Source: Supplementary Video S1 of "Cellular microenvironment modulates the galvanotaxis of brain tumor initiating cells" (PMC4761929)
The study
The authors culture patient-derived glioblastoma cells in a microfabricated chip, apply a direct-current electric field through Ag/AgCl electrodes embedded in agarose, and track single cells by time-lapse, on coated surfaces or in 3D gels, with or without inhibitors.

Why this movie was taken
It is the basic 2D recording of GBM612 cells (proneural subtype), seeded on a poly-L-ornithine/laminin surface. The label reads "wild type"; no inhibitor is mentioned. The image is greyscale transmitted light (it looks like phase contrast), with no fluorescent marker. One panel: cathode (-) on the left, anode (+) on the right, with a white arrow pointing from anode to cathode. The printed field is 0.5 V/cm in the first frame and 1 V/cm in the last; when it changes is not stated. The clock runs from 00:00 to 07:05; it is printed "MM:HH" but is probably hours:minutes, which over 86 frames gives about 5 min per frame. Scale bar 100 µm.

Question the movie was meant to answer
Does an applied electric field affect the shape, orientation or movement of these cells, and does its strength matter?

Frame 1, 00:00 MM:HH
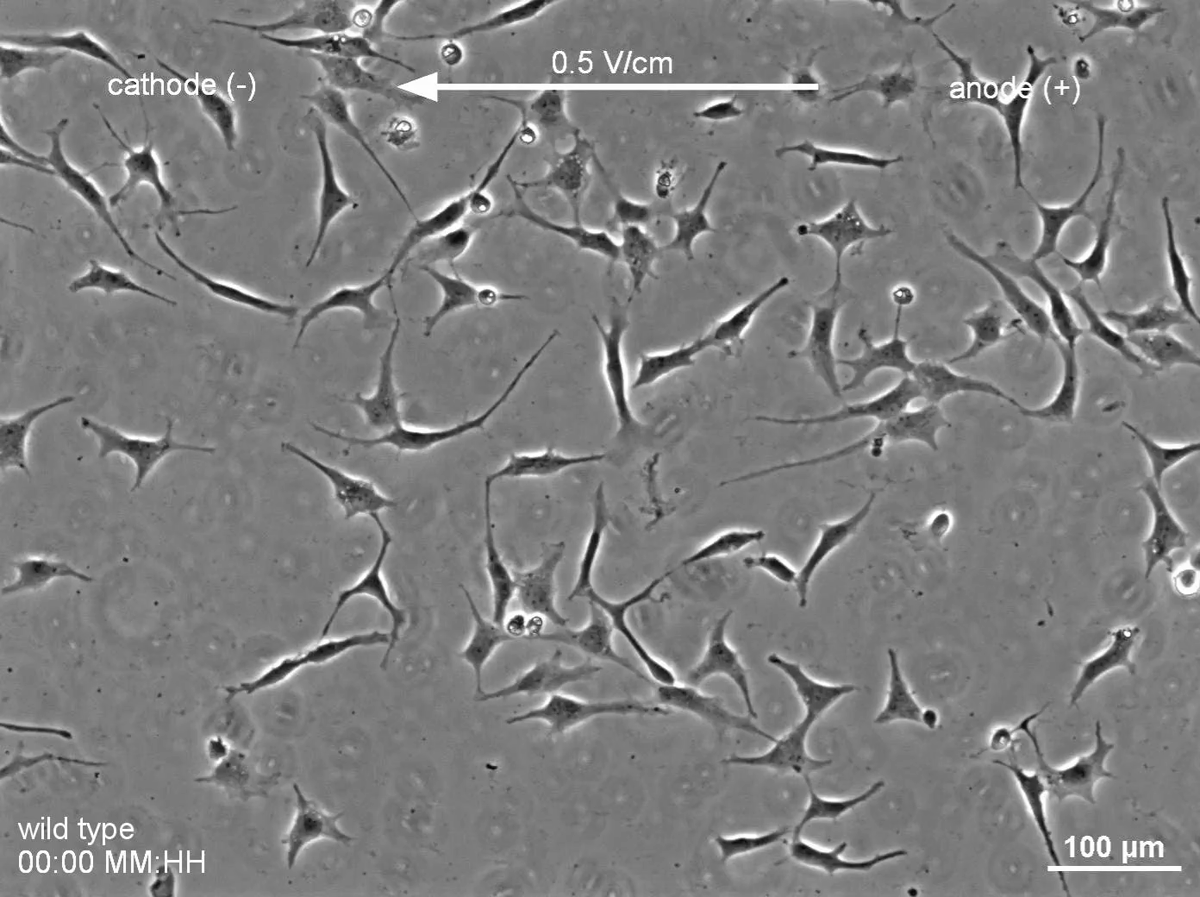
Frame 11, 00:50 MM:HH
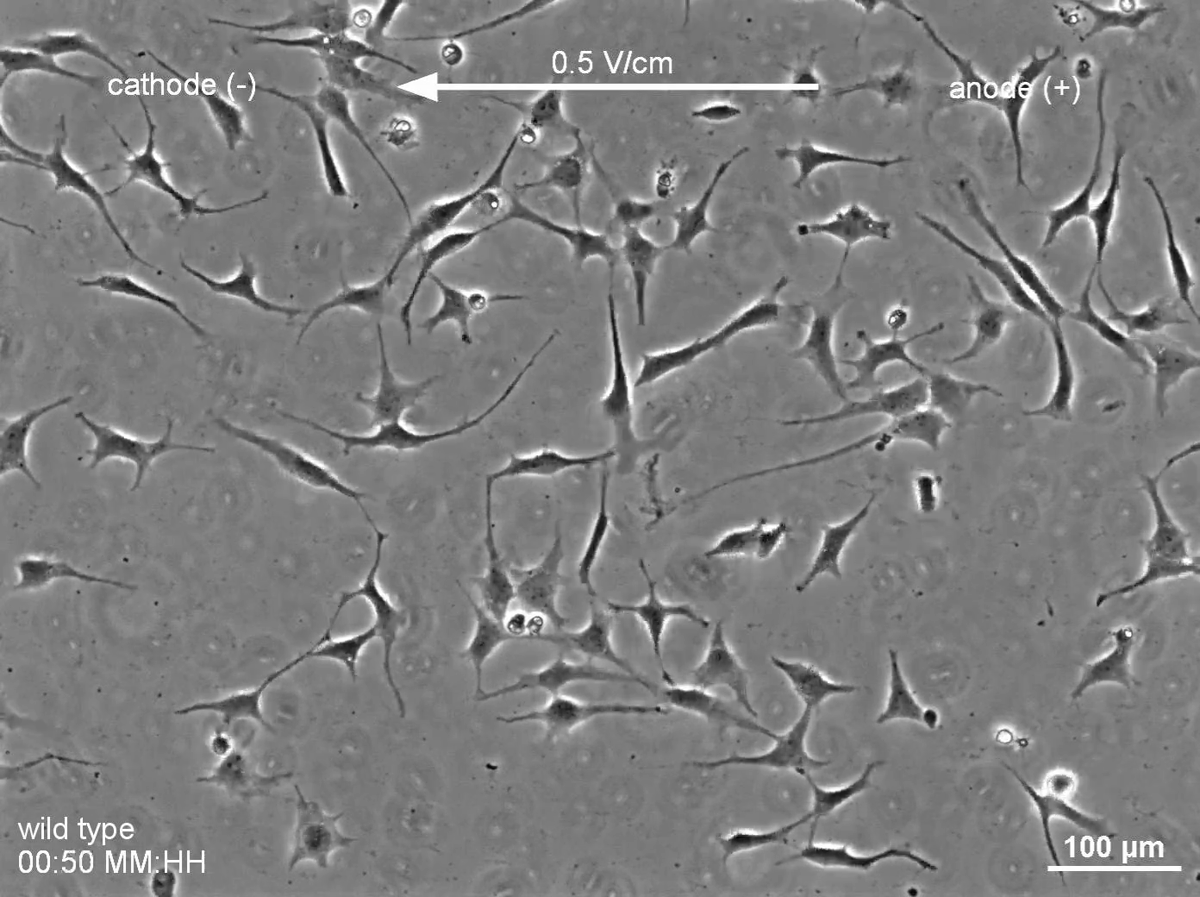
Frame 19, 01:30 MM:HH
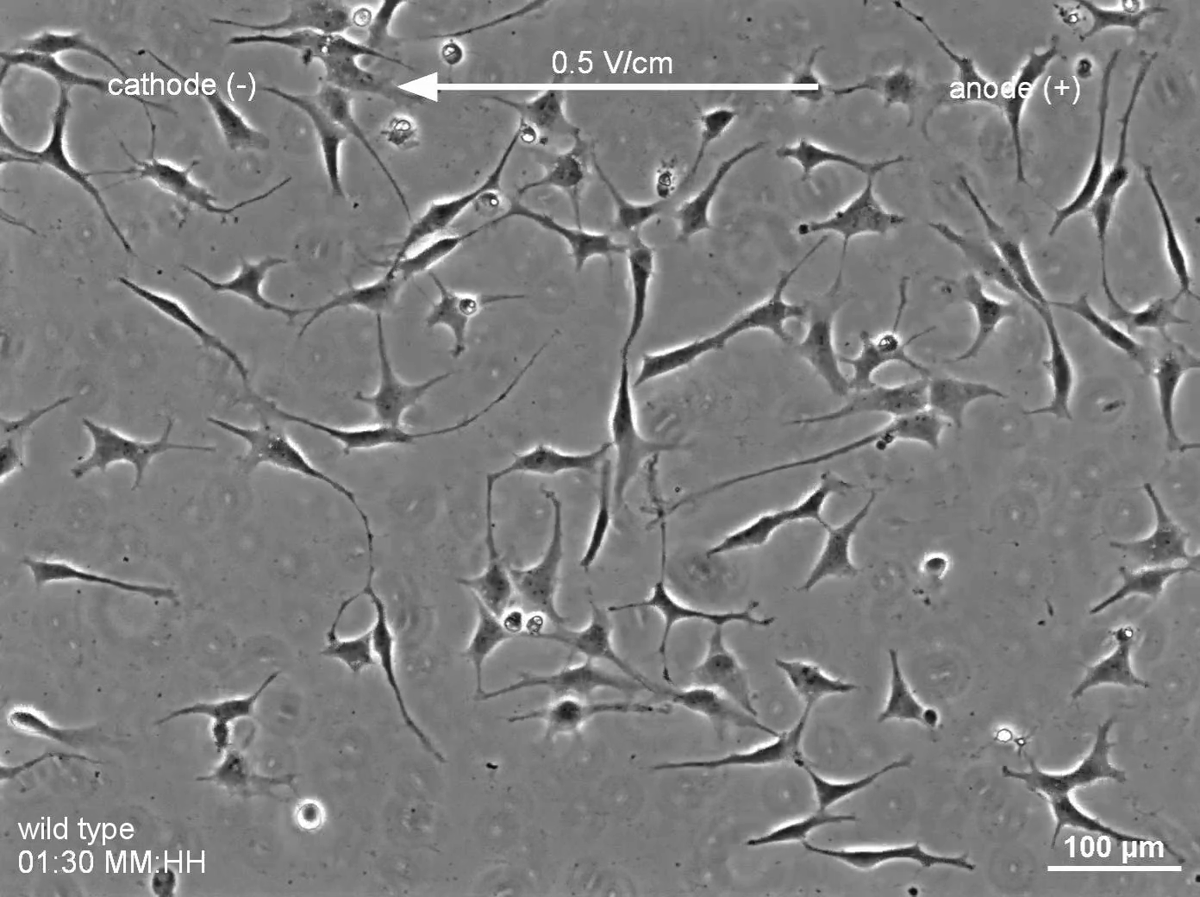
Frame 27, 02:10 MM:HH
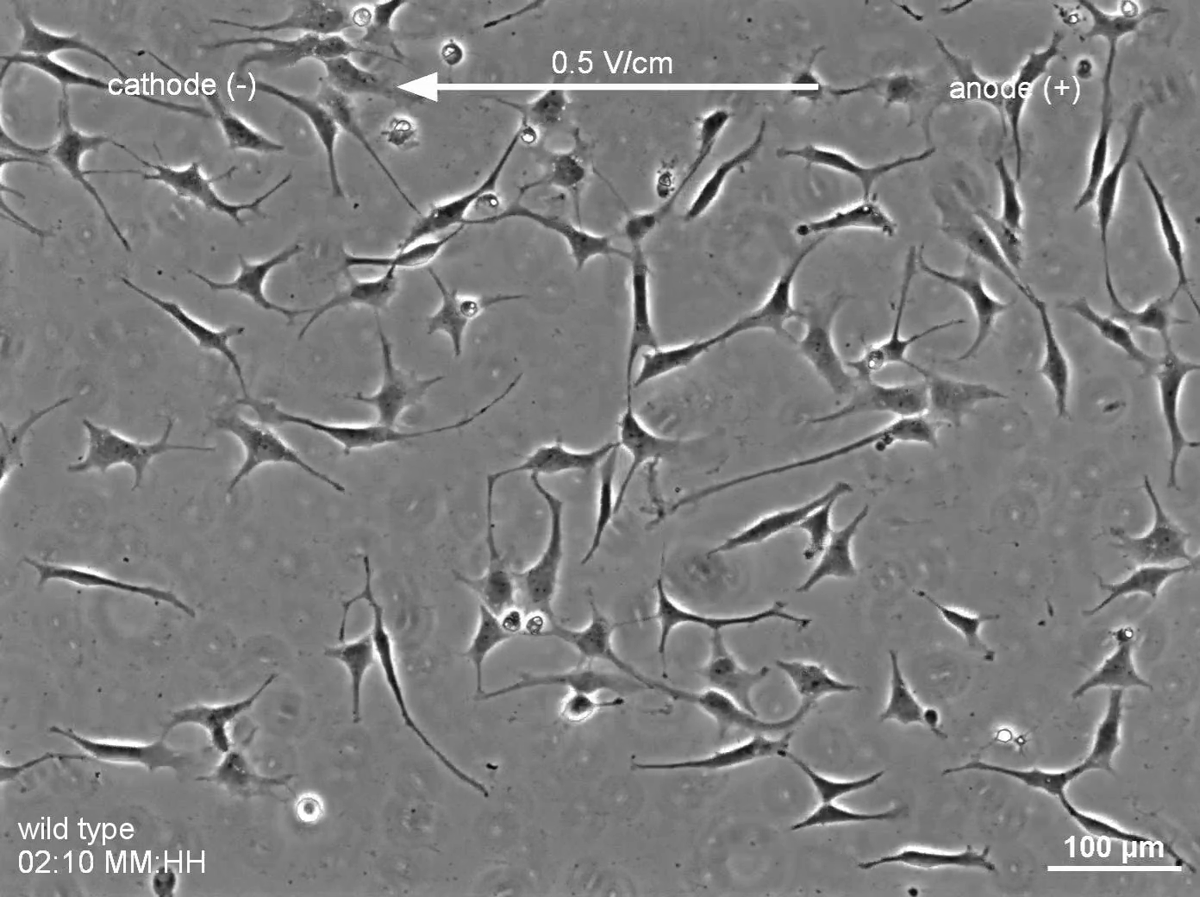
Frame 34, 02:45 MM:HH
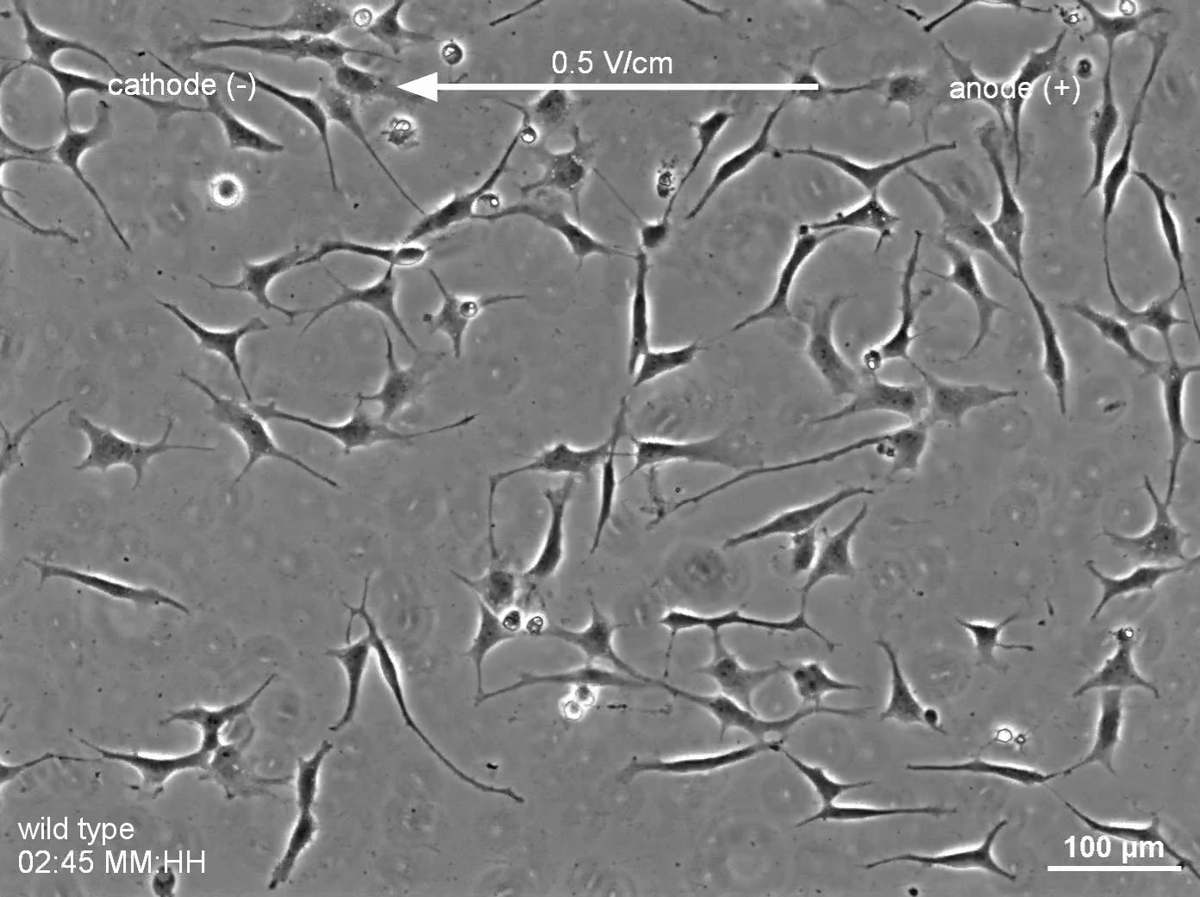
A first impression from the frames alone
One weakly spread cell seems to switch between rounded and spindle modes and may be among the cells displaced farthest anodeward. Seen in frames: the small bright rounded cell moves mainly across the field until about 01:45, spreads into a short spindle by about 02:10, rounds again by 03:20 without dividing, travels as a teardrop, contacts a nearly stationary stellate cell around 03:50-04:10, respreads and ends at the anodal edge. Inference: linking these stages gives one cell with a net anodal displacement of roughly 170-180 µm in 7 h (rough estimate from the contact sheets), about 25 µm/h against a population drift of 2-5 µm/h. The notes treated these stages as separate events. If it is one cell, low adhesion may let the field steer a cell more effectively, or this is a distinct amoeboid-like state. Amoeboid-mesenchymal switching is known in other tumour cells.

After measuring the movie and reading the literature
One small, fast tumour cell rounds and respreads
One small glioblastoma cell really does alternate between round and stretched shapes and ends about 175 µm nearer the anode, but only one of its two rounded spells went toward the anode, and compact cells in general did not follow the field clearly better than spread ones.

The tests that would decide the question, a no-field control and graded adhesion, cannot be run on this material. What follows concerns one cell in one movie, plus an imperfect population comparison.

The first reader suspected that several scattered events belonged to one glioblastoma cell. They do. The small bright cell wanders with a short tail for almost two hours, spreads into a spindle, rounds again soon after the field label changes to 1 V/cm, and runs as a teardrop to a stellate cell. It then climbs across the field trailing a thin tether, turns back, and finishes at the anodal edge. It never divides. Net anodal displacement is 175 µm in 7 h. Among 38 automatic tracks of at least 60 frames the next largest are 159, 129 and 118 µm, not checked by eye.

What clearly sets the cell apart is speed: a median half-hour speed of 59 µm/h against 10 for all 961 windows. Its outline also stays small. One of its two rounded spells was anodal: at 0.5 V/cm it drifted -5 µm/h while rounded and +45 while spread; at 1 V/cm the teardrop ran at +75. Shape and voltage changed together, so the second spell cannot be assigned to either.

With this cell removed, compact objects show no clear anodal drift (30 tracks at 0.5 V/cm, 40 at 1 V/cm), whereas cells of 500-650 µm² move anodally at 6.9 and 10.1 µm/h (51 and 64 tracks). Compact windows have the lower mean anodal velocity in four of four GBM612 2D movies, and the lower cosine in three of four. Some measurements go the other way: halo brightness correlates weakly with anodal velocity, compact windows in S4 have the higher cosine, this cell's three automatic windows at 0.5 V/cm are well directed, and the largest cells are poorly directed. The compact class also contains fragments, debris and daughters. So a strong effect is unlikely, and a weak one remains possible. One compact daughter sprinted cathodeward.

The paper does not describe such a cell or relate shape to directedness. Its plots show anodal paths of about 100 µm in 3 h with a field and a few near 200 µm without one, so the distance needs no special mechanism. Rounded-elongated switching in glioma is in print, under drug and without a field; another study finds that glioblastoma electrotaxis needs suitable laminin contact.

I conclude that the observation is real, the steering interpretation is not supported, and an ordinary small fast cell is the best reading, at about 60%. The cause of its speed and rounding is untested.

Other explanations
1) Low adhesion lets the field steer a cell better: about 10%. For: teardrop run at 1 V/cm; positive halo correlation; S4 cosine. Against: 1 of 2 rounded spells not anodal; compact objects not more anodal; compact mean vx lower than spread in 4 of 4 GBM612 2D movies (S1 3.5/5.0, S3 2.0/7.0, S4 3.8/5.7, S5 3.7/5.0 µm/h; S1 pools both fields and includes this cell; no confidence intervals), cosine lower in 3 of 4, one of them trivially (0.20/0.27, -0.01/0.37, 0.50/0.31, 0.43/0.46). Adhesion itself untested.
2) Distinct amoeboid state: about 10%. For: rounded body, blunt or ruffled edge, speed. Against: keeps tails, processes and a tether; blebs not resolved; no marker.
3) Small contaminating or recently divided cell: about 13%. For: dark outline mostly 130-280 µm² against mostly 350-650 µm². Against: no birth seen. One fast compact daughter ran cathodeward at about 66 µm/h soon after division, so a compact sprint need not be anodal (1 case).
4) Linking error: about 2%; checks exclude it to the eye.
5) Fluid or electro-osmotic drag: about 5%. Against: it moves across and against the axis at similar speed and leaves attached tails.

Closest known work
Nearest opened: PMC8773151 (passages): U251 glioma cells become rounded under CCG-1423, interpreted as mesenchymal-amoeboid transition, and it states that cells readily move between the two modes. Same: rounded versus elongated glioma migration. Differs: drug-induced, no electric field. Left as new: only that one untreated GBM612 cell rounds and respreads within hours in a DC field on laminin.
PMC7332302 (passages): T98G and U-251MG electrotaxis needs an optimal laminin-containing coating; U-251MG on iMatrix-511 is fast with large lamellipodia but directedness 0.01. Same: speed and directedness come apart. Differs: no rounded cell or switching.
PMC4761929 (source, opened): anodal bias; ROCK inhibition raises directedness, blebbistatin has no effect in 2D; no shape-mode analysis.
PMC3608730 and PMC10202939 (abstracts only, not opened): field and confinement in fibroblasts; low-adhesion fast amoeboid cancer cells in 3D, no field.

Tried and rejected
Two-cell identity error (rejected). Stage drift (rejected; frame-to-frame correlation accumulated an apparent shift because it follows moving cells, so registration to frame 1 and fixed debris were used). Compact objects more anodal (not found by area; circularity against vx -0.06, p 0.21 and -0.14, p 0.0009; but halo brightness against vx is weakly positive, which goes the other way). Positive control: the same pipeline recovers this cell's run at 78 µm/h and the anodal bias of spread cells. Similar cell in S3 (spindly and multipolar, rejected). Other compact fast movers in S1: a cathodal daughter after mitosis and a tethered cell moving across the field. Not done: no-field control, rounding of other cells at the voltage step, eye check of the top automatic tracks, S6 and S8.

